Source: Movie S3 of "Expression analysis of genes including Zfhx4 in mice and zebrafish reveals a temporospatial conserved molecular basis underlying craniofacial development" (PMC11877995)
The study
The authors compare gene expression during craniofacial development in mouse and zebrafish embryos, test the function of one gene, Zfhx4/zfhx4, and follow cranial neural crest cells (CNCCs) in living zebrafish.

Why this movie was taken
It is part of the lineage tracing of CNCCs in zebrafish; no morpholino treatment is mentioned for it. The embryo is transgenic sox10:Dendra2, anaesthetised and embedded in agarose. Dendra2 marks sox10-expressing cells, including CNCCs, and is irreversibly converted from green to red by 405 nm light. At the 15-somite stage (ss) the prospective maxillary prominence was photoconverted on both sides for clear imaging. Green is unconverted Dendra2; magenta is photoconverted Dendra2. Single panel, dorsal view, Zeiss LSM800 confocal, 45 frames, covering 15 to 30 ss (the paper equates 30 ss with 24 hours postfertilization). No clock or scale bar is visible in the two frames seen; frame interval and scale are not given. Faint grey in the background is not explained.

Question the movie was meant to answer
Where do the labelled cells on each side go between 15 and 30 ss, and how does their distribution change?

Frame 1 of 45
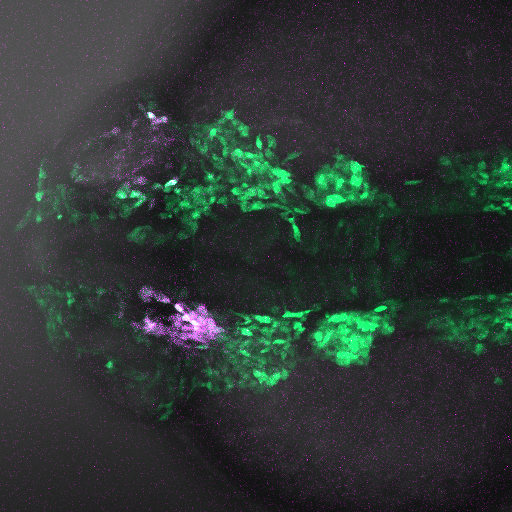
Cranial neural crest cells arise at the edges of the dorsal neural tube, become migratory and spread in streams on each side of the head. In zebrafish, anterior crest travels around the eye to help build the upper jaw, palate and anterior skull, while more posterior streams fill the pharyngeal arches. Signals from neighbouring tissues and contacts between the cells normally keep these streams apart. Converting Dendra2 in the prospective maxillary crest marks one subset within the sox10-expressing population, so the movie can test whether these cells stay together, spread around the eye or move toward the midline or jaw.

At 15 ss, migration is already under way: sox10-positive cells flank the largely unlabelled brain, with scattered cells reaching the front of the head and denser groups behind the eyes. A compact cluster farther back is probably hyoid crest, though otic epithelium could contribute. One elongated cell extends toward the midline, a shape consistent with migration.

The two converted groups start unequal. One is dense, medial to and behind its eye; the other is fainter and spread across the opposite eye region, with only a few bright cells. Uneven conversion or a tilted head could explain this, so later left–right differences must be judged against this start.

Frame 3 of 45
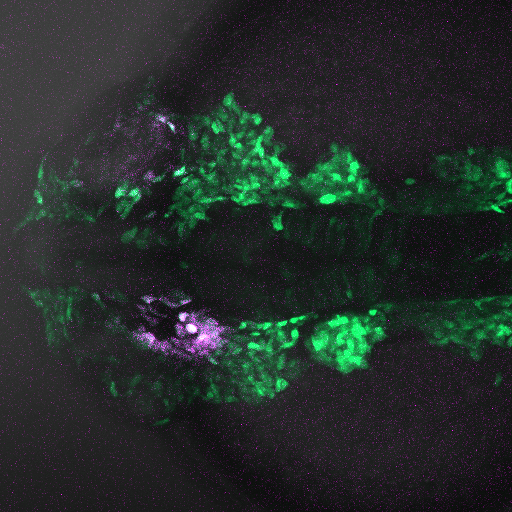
The crest streams on both sides of the head are moving outward from the brain, as expected for cells heading ventrolaterally toward the arches. The unconverted stream behind each eye pushes its lateral edge outward, while the cluster behind it remains distinct. Because the two sides move in opposite directions, simple drift cannot explain this, though the widening brain may also push cells outward.

The dense converted group shifts slightly the same way but stays largely together. Its medial cells rearrange into thin strands around an unlabelled gap, suggesting that they stay in contact while migrating around an obstacle, perhaps the back of the eye. Two bright cells within it round up; they could be preparing to divide, but no division is visible. The fainter group dims overall, which bleaching or a depth change could explain, yet its few bright cells are already moving: each shifts about a cell length toward the rear of the eye, and the medial ones also shift outward.

The elongated cell near the midline shortens and its body moves forward and toward its stream. Its process therefore probably pointed outward, as in a late-emigrating crest cell, rather than reaching toward the midline as I suggested earlier.

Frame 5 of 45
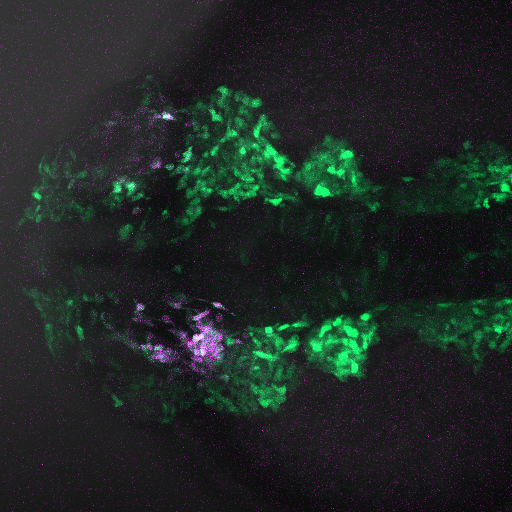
The dense converted group is loosening from a compact mass into a migrating mesenchyme that spreads around the eye. One part stays packed beside the unconverted stream behind the eye, while other cells separate into strings reaching forward and along the medial side. Elongated cells now enter the formerly open gap, which weakens my idea that it marked a solid obstacle; it may simply have been space between cells. In other crest, dispersal combines brief adhesion with contact-driven repolarisation, which could keep the cells spreading without scattering completely.

The two rounded bright cells give way to elongated and clustered ones, but their identities cannot be followed well enough to call a division. The late cell near the midline has reached its stream and flattened along its inner edge, supporting late emigration. The unconverted streams continue to edge outward on both sides and remain separate from the hyoid clusters. On the fainter side, two converted cells medial to the eye keep moving outward and backward by another one to two cell lengths, toward the unconverted stream, so both converted groups are migrating despite their unequal label.

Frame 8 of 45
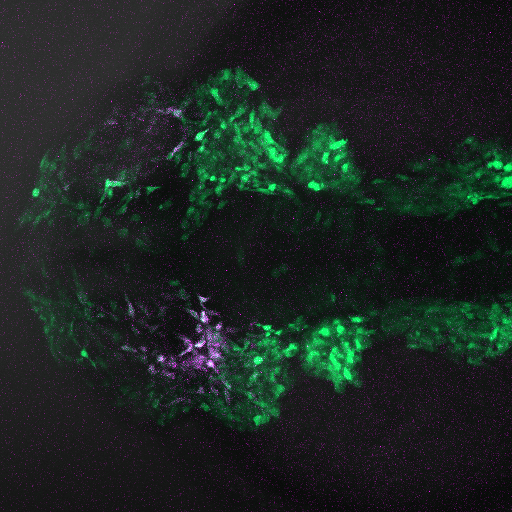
The converted maxillary crest is now dispersing as individual mesenchymal cells. On the densely labelled side, the packed core opens into spindle- and star-shaped cells with long processes, some pointing outward among unconverted cells behind and beside the eye. The spindle cell along the brain edge moves forward, then shortens and points back toward the group, so neighbours take different paths while the population stays local. In other crest, contact between cells repolarises their protrusions; a similar mechanism probably drives this spreading.

The fainter side keeps migrating: one converted cell elongates and continues outward and backward to the edge of the unconverted stream, while another more lateral cell spreads processes there. Together they outline what is probably the back of the eye. Medial to that eye, two bright cells elongate and slip forward. They carry a little converted Dendra2 beside plenty of the unconverted form, so they are probably partly converted members of the same group, and that group is parting in two directions.

Both postoptic streams and hyoid clusters keep advancing outward with the gap between them intact, so local mixing has not erased the separation of streams.

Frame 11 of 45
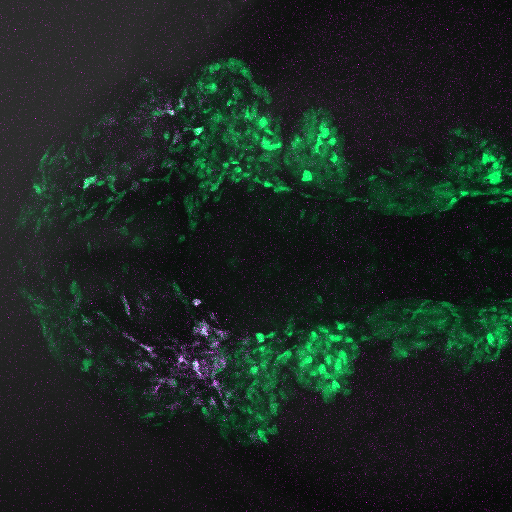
The crest streams are being shaped into arch primordia, while crest around the eyes moves toward the face. On both sides the hyoid clusters lengthen outward, and the gap in front of one sharpens into a cleft. Just behind them a smooth-edged oval now stands out on each side, probably the sox10-expressing otic vesicle. This strengthens the hyoid identity of the clusters in front, because ear and crest can now be told apart.

The dense converted group shifts outward and slightly forward as its core loosens. Spindle-shaped cells point forward along the medial side of the eye, while one cell at its brain-facing edge rounds up and stays behind; it could be pausing or entering mitosis, but no division is seen. On the fainter side, the bright, partly converted cells medial to the eye advance steadily by the same route, with elongated unconverted cells strung out behind them, suggesting a shared path between eye and brain.

Paired thin strands of unconverted cells persist toward the midline at matching levels, perhaps along a brain fold.

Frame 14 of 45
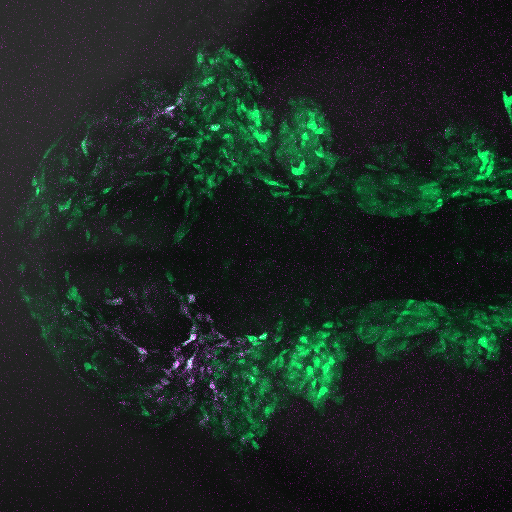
The dense converted crest is opening into an open mesh of cells joined by long processes. Its packed core thins, and the rounded cell left at the brain-facing edge is now joined to it by a branching chain that borders an unlabelled space. No division is visible there. Contact-guided dispersal is the likely process, since the cells separate yet remain linked.

Otic vesicles and hyoid clusters shift forward together on both sides while the front of the head holds still, so some forward crest movement is probably passive, perhaps from growth or tissue compaction. Active movement is clearer on the fainter side, where the two partly converted cells medial to the eye part company. One branches, stretches and turns outward across the eye region, while the other continues forward toward the front of the head. Cells with the same start therefore take different routes, as expected if contact makes them repolarise away from each other, though no signal shows that cause. The most strongly converted cells there remain at the postoptic edge.

Both otic ovals brighten slightly and one rounds up around a darker centre, consistent with an epithelial vesicle and its lumen.

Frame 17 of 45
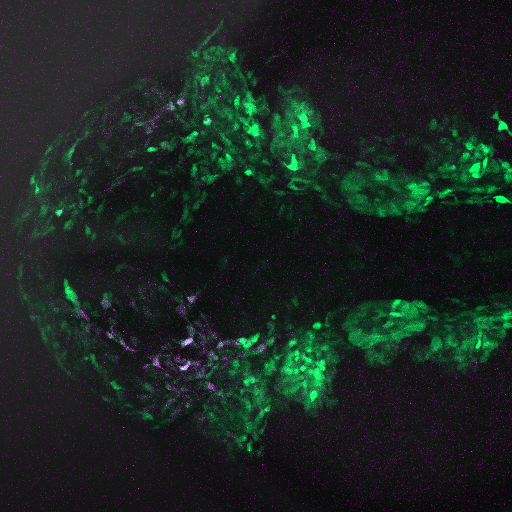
The dense converted crest is feeding a chain of cells forward between eye and brain. A bright converted cell, or its close neighbour, has stretched along the front of the gap in the mesh, and a bright unconverted cell ahead has elongated toward the front of the head, its tail meeting the converted chain. This suggests contact-linked migration along a shared path. Most of the group stays beside the postoptic stream and fills in as a broader mesh, and a few converted cells reach back along the stream's brain-facing edge. The cell left at the inner edge remains there, dimmer.

On the fainter side, strongly converted cells form a short chain at the back of the eye, but the two partly converted cells have gone ahead: one lies compact near the front of the head and the other elongates forward over the outer eye. Both groups thus leave cells behind the eye and send others toward the face. A thin process now projects from the outer tip of the neighbouring stream, perhaps a protrusion of a leading cell.

Otic vesicles, hyoid clusters and crest behind the ear again shift forward together, supporting passive tissue movement. Behind one ear, a tight stack of cells separates, so local dispersal adds to it.

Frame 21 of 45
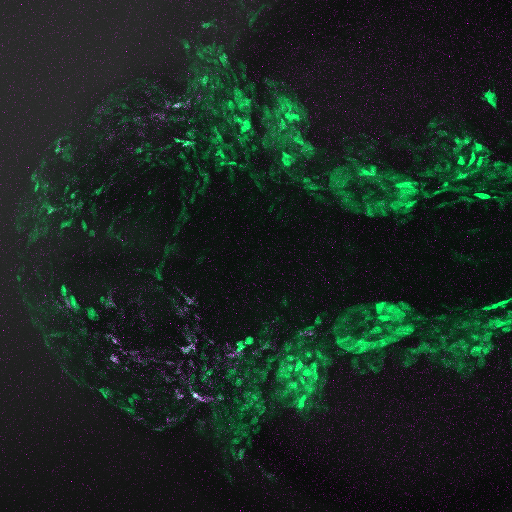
Crest cells are now leaving the ends of their streams singly and in chains. At the outer tips of both postoptic streams, thin processes and then separate cells appear beyond the packed edge, supporting the earlier guess of a leading-cell protrusion. An isolated bright cell lateral to the crest behind one ear is just as active: it trails a long tail, then rounds up as it moves outward, while its forward shift roughly matches the ear's and is probably passive.

On the fainter side, a strand of unconverted cells lengthens steadily to the midline, so some crest moves medially, probably along a brain fold. The strongly converted cells there stay at the back of the eye, while the two partly converted ones remain near the front of the head and over the outer eye.

Densely converted crest spreads farther along the medial side of its eye, bordering a dark space, while a bright cell lies elongated farther outward beside the postoptic stream. At the front of its chain, the bright unconverted profile resolves into three compact bodies. It already looked like two touching bodies, so one division or separation of overlapping cells could explain the third. A converted cell slides forward beside this row.

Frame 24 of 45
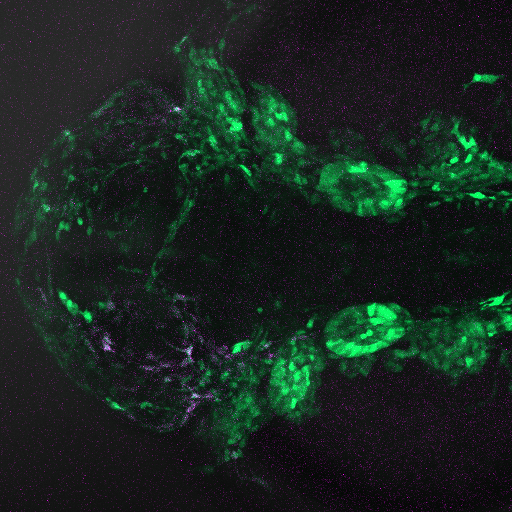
The densely converted crest is now contributing cells to the front of the head while the rest stays a linked mesh around the eye. One converted cell that had been level with the bright unconverted row moves past it toward the front of the face, keeping its label as it goes. The three compact bodies in that row draw close into an unbroken line, so they are at least holding contact, whether or not any are sisters. Other converted cells still reach back past the hyoid cluster toward the ear, so the group spreads both ways. On the fainter side, strongly converted cells stay behind the eye.

The strand near the midline closes from separate pieces into a continuous line. Its midline end swings forward, though less far than the ears, while its base stays put, so tissue carriage alone does not account for it and its cells are probably rearranging.

Behind the ears crest cells remodel: the isolated cell turns from compact to elongated as it moves outward, a spindle cell branches, and on one side the post-otic crest gathers into a rounded mass, perhaps an arch primordium. In that side's otic vesicle, one bright body near the lumen becomes two, possibly a division at the apical surface, where epithelial cells commonly divide.

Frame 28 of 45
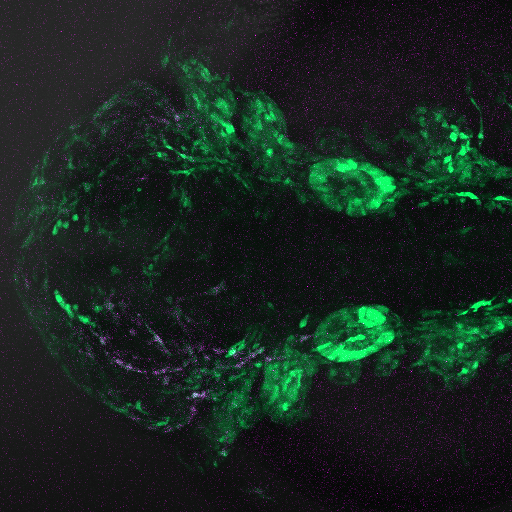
The densely converted crest is reorganising from an open mesh into a long curved band along the inner and rear margin of its eye. The unconverted row ahead stretches thin and lines up with the band. Cells probably align along the tissue boundary while keeping contact with neighbours. Dispersal continues in other directions: the converted cell that passed the front row carries on to the frontmost rim of the head, where it is faint, showing that crest from this group can reach the face. Another elongates from the inner edge, then lies separately over the brain, and a third reaches back almost to the otic vesicle, which is itself moving forward.

On the fainter side, compact cells at the inner edge of the postoptic stream become forward-pointing spindles, suggesting a new directed outflow. The midline strand breaks into separate cells.

Behind the ear, the isolated cell moves tailward out of view, against the forward tissue shift, so it is actively migrating. The paired otic bodies now form one elongated profile, weakening my suggestion of division.

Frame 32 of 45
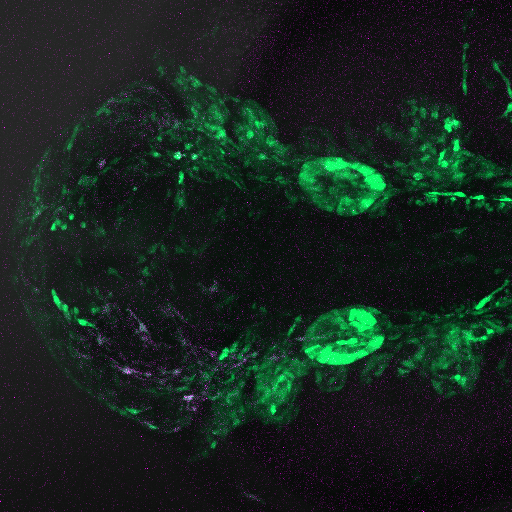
Crest behind the ears is now dividing its work between arch building and long-range dispersal. Beside and behind one otic vesicle, small lobes separate from the larger crest mass, probably posterior arch primordia being partitioned by pharyngeal pouches. On the opposite side, a spindle cell leaves the post-otic mass and moves steadily outward, trailing free of it, while a branched cell comes into view farther back. Such solitary lateral migrants are probably pigment-cell precursors, though sox10 alone cannot show this. The outer tips of both postoptic streams, which had advanced until now, draw back from view; their leading cells may have moved ventrally.

The densely converted crest keeps its position around the eye, but its band loosens again into a mesh, so the alignment I described was transient. A converted cell keeps its process against the front of the ear. An unconverted neighbour there rounds up, then elongates again without dividing, so rounding alone does not mark mitosis here.

On the fainter side, the forward-pointing spindles shorten into compact bodies, weakening my suggestion of directed outflow; two of the brightest carry some converted Dendra2. A compact converted profile appears over that eye and stays; it may have entered from another depth.

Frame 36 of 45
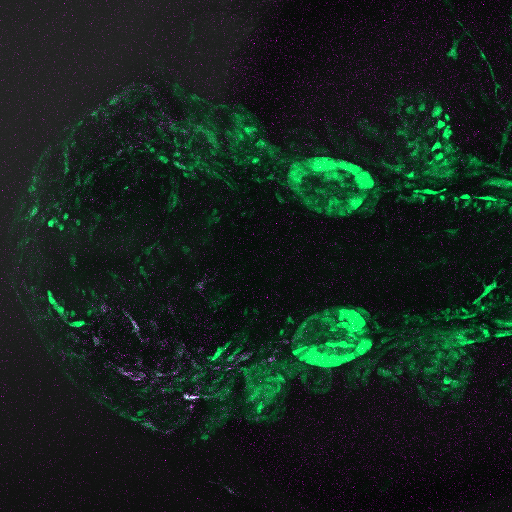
Crest behind the ears is exploring, while maxillary crest near the eyes largely holds its place. Beside one post-otic mass, the outward-moving spindle cell becomes compact and a neighbour stretches into a long, thin cell whose processes seem to meet it. If they touch, contact could redirect either cell, as in other crest. On the opposite side, a spindle beside the hindbrain sprouts fingers at its midline-facing end. Its body swings toward the midline but does not go forward, although the ear advances by about a cell length, so it is holding its place against the tissue shift rather than being carried.

The outer tips of both postoptic streams keep receding from view while the hyoid lobes remain. Their leading cells have probably moved ventrally, out of the imaged depth, though head tilt could contribute.

Densely converted crest remains a mesh around its eye, still reaching the ear, with no clear new advance into the face. On the fainter side, the compact converted cell dims and probably shifts backward over the eye by about two cell lengths, although another cell coming into focus could look the same.

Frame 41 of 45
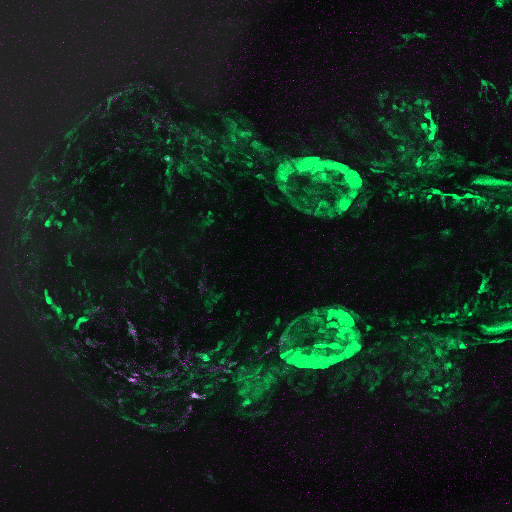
Crest behind the ears keeps dispersing while arch crest stays divided into repeated units. The outward-moving cell and the long cell beside it part: the first turns into a branched spindle lying well ahead of its old position, moving over three times the ear's passive forward shift, while the other withdraws its long process, stays back and sprouts short ones. Separation after apparent contact fits contact-driven repolarisation, though the contact itself is unproven. Both still resemble pigment-cell precursors.

Beside the opposite ear, three rounded lobes persist in a row between the hyoid and rear crest masses, strengthening the case that pouches are partitioning the posterior arches. The probing cell beside the hindbrain shortens and edges toward the midline but advances far less than the ear, so it is still resisting the tissue shift. A regular row of small sox10-positive bodies now lines each edge of the hindbrain; sox10 promoter fragments also drive reporters in central interneurons (PMC2601039), so these are probably neurons rather than migrating crest.

Densely converted crest remains a mesh around its eye, with a strand to the ear and no new facial advance. Its brightest outer cell stays at the rear of the eye as the ear moves forward, so it is probably held by local tissue.

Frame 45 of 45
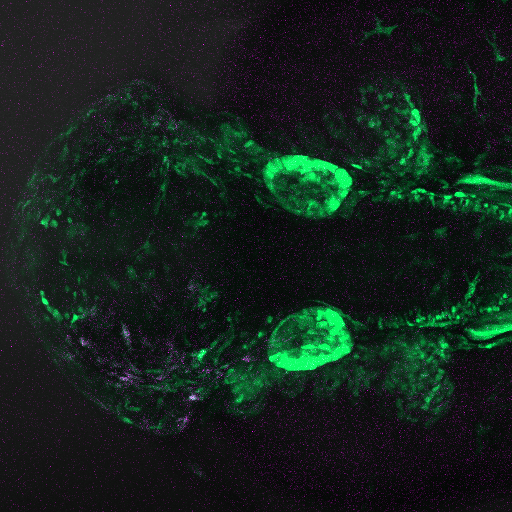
Maxillary crest ends the movie as a dispersed mesenchyme that remains mostly local to its eye, while crest behind the ears is still migrating. The densely converted cells keep their mesh along the inner and rear eye margin, and the brightest one again holds position as the ear moves forward. Their strand to the ear, kept since about the middle of the movie, abruptly shortens to a compact profile short of it; the cell may have retracted, or its tip may have left the imaged depth. Few distinct converted cells remain on the fainter side, so the final left–right contrast cannot be read as different migration.

Behind the ear, the outward-moving cell stretches, travels about three times as far forward as the ear, then branches again, consistent with cycles of polarised movement and repolarisation. Its former neighbour elongates but advances only about as far as the ear, as does the probing cell beside the hindbrain, so both are mostly carried. Both post-otic masses bulge outward, with bright or elongated cells outlining parts of their margins, consistent with continued growth or cell influx.

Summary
Cranial neural crest leaves the dorsal neural tube and builds much of the face, using cell motility, contact between neighbours and movement of surrounding tissue. The movie runs from 15 ss (frame 1) to about 30 ss, or 24 hpf (frame 45), which by standard staging would be roughly 10 minutes per frame. In frames 1–8, sox10-positive streams push outward on both sides while postoptic and hyoid crest stay separate. The densely converted maxillary group loosens from a packed mass into linked spindle- and star-shaped cells, probably through brief adhesion and contact-driven repolarisation. By frame 21 its spread has grown about 1.7-fold, forming a mesh along the medial and rear side of its eye with chains reaching forward; it widens little after frame 24. It briefly aligns into a band at frame 28, then loosens by frame 32. Partly converted cells on the other side also move forward by frame 17. Postoptic tips extend until about frame 27, then recede from view. Behind the ears, arch crest is partitioned into a row of lobes by frames 32–41, while solitary cells migrate laterally through frame 45. The ears and hyoid crest meanwhile shift forward together.

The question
The movie answers partly. On the densely converted side, the compact medial group (frame 1) spreads outward and opens into a mesh (frame 8), extends along the medial and rear eye margin (frame 21), and ends as a broad arc from just behind the front of the head to the rear of the eye (frames 32 and 45). Most cells remain local, but one can be followed past the front row to the frontmost rim of the head (frames 18–29), others reach the ear or lie over the brain. The companion lateral movie of one-sided maxillary conversion shows a similar mesh, with a strand to the ear that lasts to the end. On the other side, strongly converted cells gather at the back of the eye (frame 8) and stay nearby (frame 21). Two partly converted cells medial to the eye go forward, separate around frames 11–14, and reach the front of the head and the outer eye by frame 17; the first travels nearly one ear length. Both sides therefore split between cells that stay behind the eye and a few that go toward the face. Unequal starting label, dilution, bleaching and unseen depth prevent a quantitative left–right comparison or proof of final fates.

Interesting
1. Both otic vesicles move steadily toward the eyes, by almost one ear length between frames 17 and 45, while the front of the head barely moves. Tissue compaction or head straightening may therefore carry crest forward. I am confident of the shift, not its cause. Tracking nuclei of brain, ear and crest together would separate carried from active movement; a looser mount would test restraint.

2. Solitary branched or spindle cells spread lateral to the post-otic crest (frames 21, 32, 45), and one moves forward about three times as fast as the ear (frames 36–45). They may be pigment-cell precursors that repolarise after contact. Migration is fairly certain; identity and mechanism are not. A mitfa reporter with long-term tracking, and ablation of a neighbour, would test each.

3. Small paired cell clusters lie over the brain behind the eyes at frame 45, and a converted cell lies near one of them at frames 32 and 45. Some maxillary-labelled crest may move medially, perhaps toward brain coverings. Confidence is low, because neural sox10 expression or depth change could explain them. Single-cell conversion with deeper stacks and a brain-surface marker would test this.

